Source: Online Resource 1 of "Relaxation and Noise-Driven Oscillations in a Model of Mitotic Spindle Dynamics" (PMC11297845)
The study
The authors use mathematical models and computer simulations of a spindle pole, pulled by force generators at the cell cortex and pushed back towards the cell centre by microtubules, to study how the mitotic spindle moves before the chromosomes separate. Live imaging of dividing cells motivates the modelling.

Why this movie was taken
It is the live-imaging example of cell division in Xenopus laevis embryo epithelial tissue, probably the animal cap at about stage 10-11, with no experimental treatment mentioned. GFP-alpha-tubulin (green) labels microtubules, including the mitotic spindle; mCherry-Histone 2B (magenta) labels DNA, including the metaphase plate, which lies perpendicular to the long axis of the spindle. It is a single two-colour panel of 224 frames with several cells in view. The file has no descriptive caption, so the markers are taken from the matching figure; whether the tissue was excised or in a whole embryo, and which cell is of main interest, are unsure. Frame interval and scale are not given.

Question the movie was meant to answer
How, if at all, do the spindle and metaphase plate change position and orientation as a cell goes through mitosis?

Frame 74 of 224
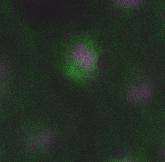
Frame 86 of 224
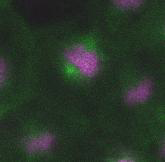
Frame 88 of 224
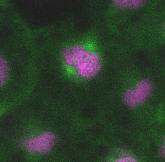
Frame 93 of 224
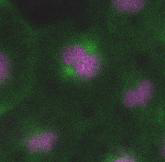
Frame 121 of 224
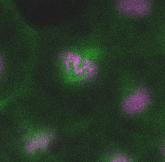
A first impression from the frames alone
Nuclear envelope breakdown may fall around frames 102-109, much later than the notes place it. Frames 86-102 show a smooth-edged, evenly textured chromatin mass, about as large as the frame 1 nucleus. Tubulin is largely excluded from it, and two compact poles sit in dents on opposite sides. By frame 109 the chromatin region is paler, as if tubulin signal now overlaps it, and the poles have broadened. By frame 121 separate chromosome strands are visible, and a spindle and plate follow. An intact prophase nucleus dented by two centrosomes, then opened to tubulin, explains this order at least as well as a long prometaphase. The smaller chromatin profile at frames 58-83 would then be a defocused or grazing slice. If so, the 40-50 degree turn in frames 46-74 is centrosome migration around a nucleus, not spindle rotation, and the prometaphase axis at frame 88 is a pre-spindle centrosome axis. The right neighbour does not pale in the same way, but the lower-left one partly does, and video compression can dull colour.

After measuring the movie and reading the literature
Nucleus probably opens to tubulin near frame 106
In the one dividing frog embryo cell shown, tubulin suddenly fills the chromosome region around frame 106, so the two bright tubulin spots seen earlier are probably centrosomes moving round a still-closed nucleus rather than the ends of a rotating spindle.

No envelope marker, import reporter or z-stack is available, so opening of the nucleus is inferred, from one dividing cell with three neighbouring nuclei as controls.

Before a spindle can form inside an animal nucleus, the envelope must open. With tubulin and histone labels, that should appear as tubulin entering the chromatin region, then separate chromosomes.

That order is seen in 1 of 1 dividing cells. Up to frame 102 the chromatin is smooth and about as large in area as at frame 1, with two compact tubulin spots in dents on its sides. Between frames 103 and 110, green inside it rises from about 25 to 68 above background while histone and cytoplasm hardly change; the midpoint is 105.7. The trough between the spots fills. Chromatin edges stay equally sharp, so the nucleus did not go out of focus. Chromatin then contracts, strands appear, and a spindle and plate follow.

One measurement cuts against a simple reading. The lower-left nucleus gains green from about the same frame, by less than half as much, and reaches a similar green-to-histone ratio without ever dividing; the other two neighbours do not. Tubulin drifting into the slice therefore remains possible. The sequence, not the green rise alone, supports breakdown.

The earlier shrinking of chromatin is mostly focus: it tracks dimming of every nucleus in view (r=0.91) and reverses when all refocus. A small early step could hide in those frames, but in-focus frames 86-100 show the lowest ratio, 0.23.

The turn at 46-74 also reads differently. The brighter spot moves about 45 degrees one way, the weaker about 15-20 the other; their angle opens from 96 to about 156 degrees under four analysis settings. Separating centrosomes explain this better than a rigid spindle turning in plane. The second spot is weak before frame 85, and tilt in depth is untested.

Fig. 1 shows the same cell in metaphase only, apparently from frame 126; matching its panels by eye gives 6 s per frame, so the step takes about 40 s, some 2 min earlier. The text passages found do not discuss it. The other movie is simulated.

The biology is ordinary. Prophase centrosome separation and permeabilisation are documented in human cells, and tubulin concentration in the former nucleus in worms and flies. I accept the timing at about 0.85 and the centrosome reading at about 0.8. Practical use: in this movie, pole angles before about frame 106 should not be pooled with spindle rotation.

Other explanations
1. Breakdown at frames 50-60, then a long prometaphase: about 0.05. For: the chromatin profile shrinks, foci turn, and the green/histone ratio is 0.37-0.50 at 46-82. Against: shrinkage follows field-wide defocus (r=0.91), two bystander nuclei also reach 0.45-0.73 while defocused, and on refocus at 86-100 the ratio is 0.23 with smooth chromatin.
2. Overlying spindle or aster tubulin drifting into the slice at 102-110: about 0.08. For: real focus shifts elsewhere (82-88, 163-167); the lower-left nucleus brightens at the same time; the apparent pole axis dips from about 50 to 22 degrees and returns by 118. Against: edge sharpness and bystander histone are steady, and chromosomes emerge next.
3. Compression or colour artefact: about 0.01; luma changes and the step is largest in one cell.
4. Breakdown slightly earlier (about 86-102), the step being microtubule growth in an already open nucleus: about 0.05. The data cannot separate dimer from polymer; the trough until about 103 is against it.
For the turn: a bipolar spindle tilting in depth could change the apparent angle; not excluded in one plane.

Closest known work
Nearest: PMC5778756 (passages opened). HeLa with GFP-alpha-tubulin and H2B-RFP: tubulin builds up at centrosomes in prophase until envelope permeabilisation, when the barrier is lost and peripheral tubulin falls 15-20%. Same kind of markers and order; here one frog cell, and no cytoplasmic fall measured. Left as new: only the timing for this cell.
PMC10791920 (passages opened): RPE-1 centrosomes separate along the envelope in prophase and reach the shortest nuclear axis before permeabilisation. Same kind of movement; here one cell in one plane.
PMC11222656 (passages opened): tubulin concentrates in the nuclear volume at breakdown in C. elegans oocytes, citing about 1.5- to 2-fold in worm and fly mitosis. Here tubulin also exceeds cytoplasm, but polymer is not separated from dimer.
PMC5839792 (passages opened): same markers in stage 10 Xenopus epithelium; passages seen deal with metaphase and anaphase.
PMC3332010 (opened): no match for the envelope or prophase terms. Larson and Bement 2017 was not found and not read.

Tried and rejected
Duplicate or spliced frames as the cause: none at 102-110; the largest jump is frame 201, where plate turns to separated chromatids at once, so frames may be missing there.
Green/histone ratio as a stand-alone test of breakdown: rejected, because defocus and the lower-left nucleus raise it too.
Pole-distance collapse at 108-115 (31 to 22 px): not claimed; the peak finder loses discrete poles once the region fills, and the axis swings.
Lower-left nucleus as a second breakdown: it stays smooth and later returns as an enlarged interphase-like nucleus.
Repetition in movie 2: simulation only.

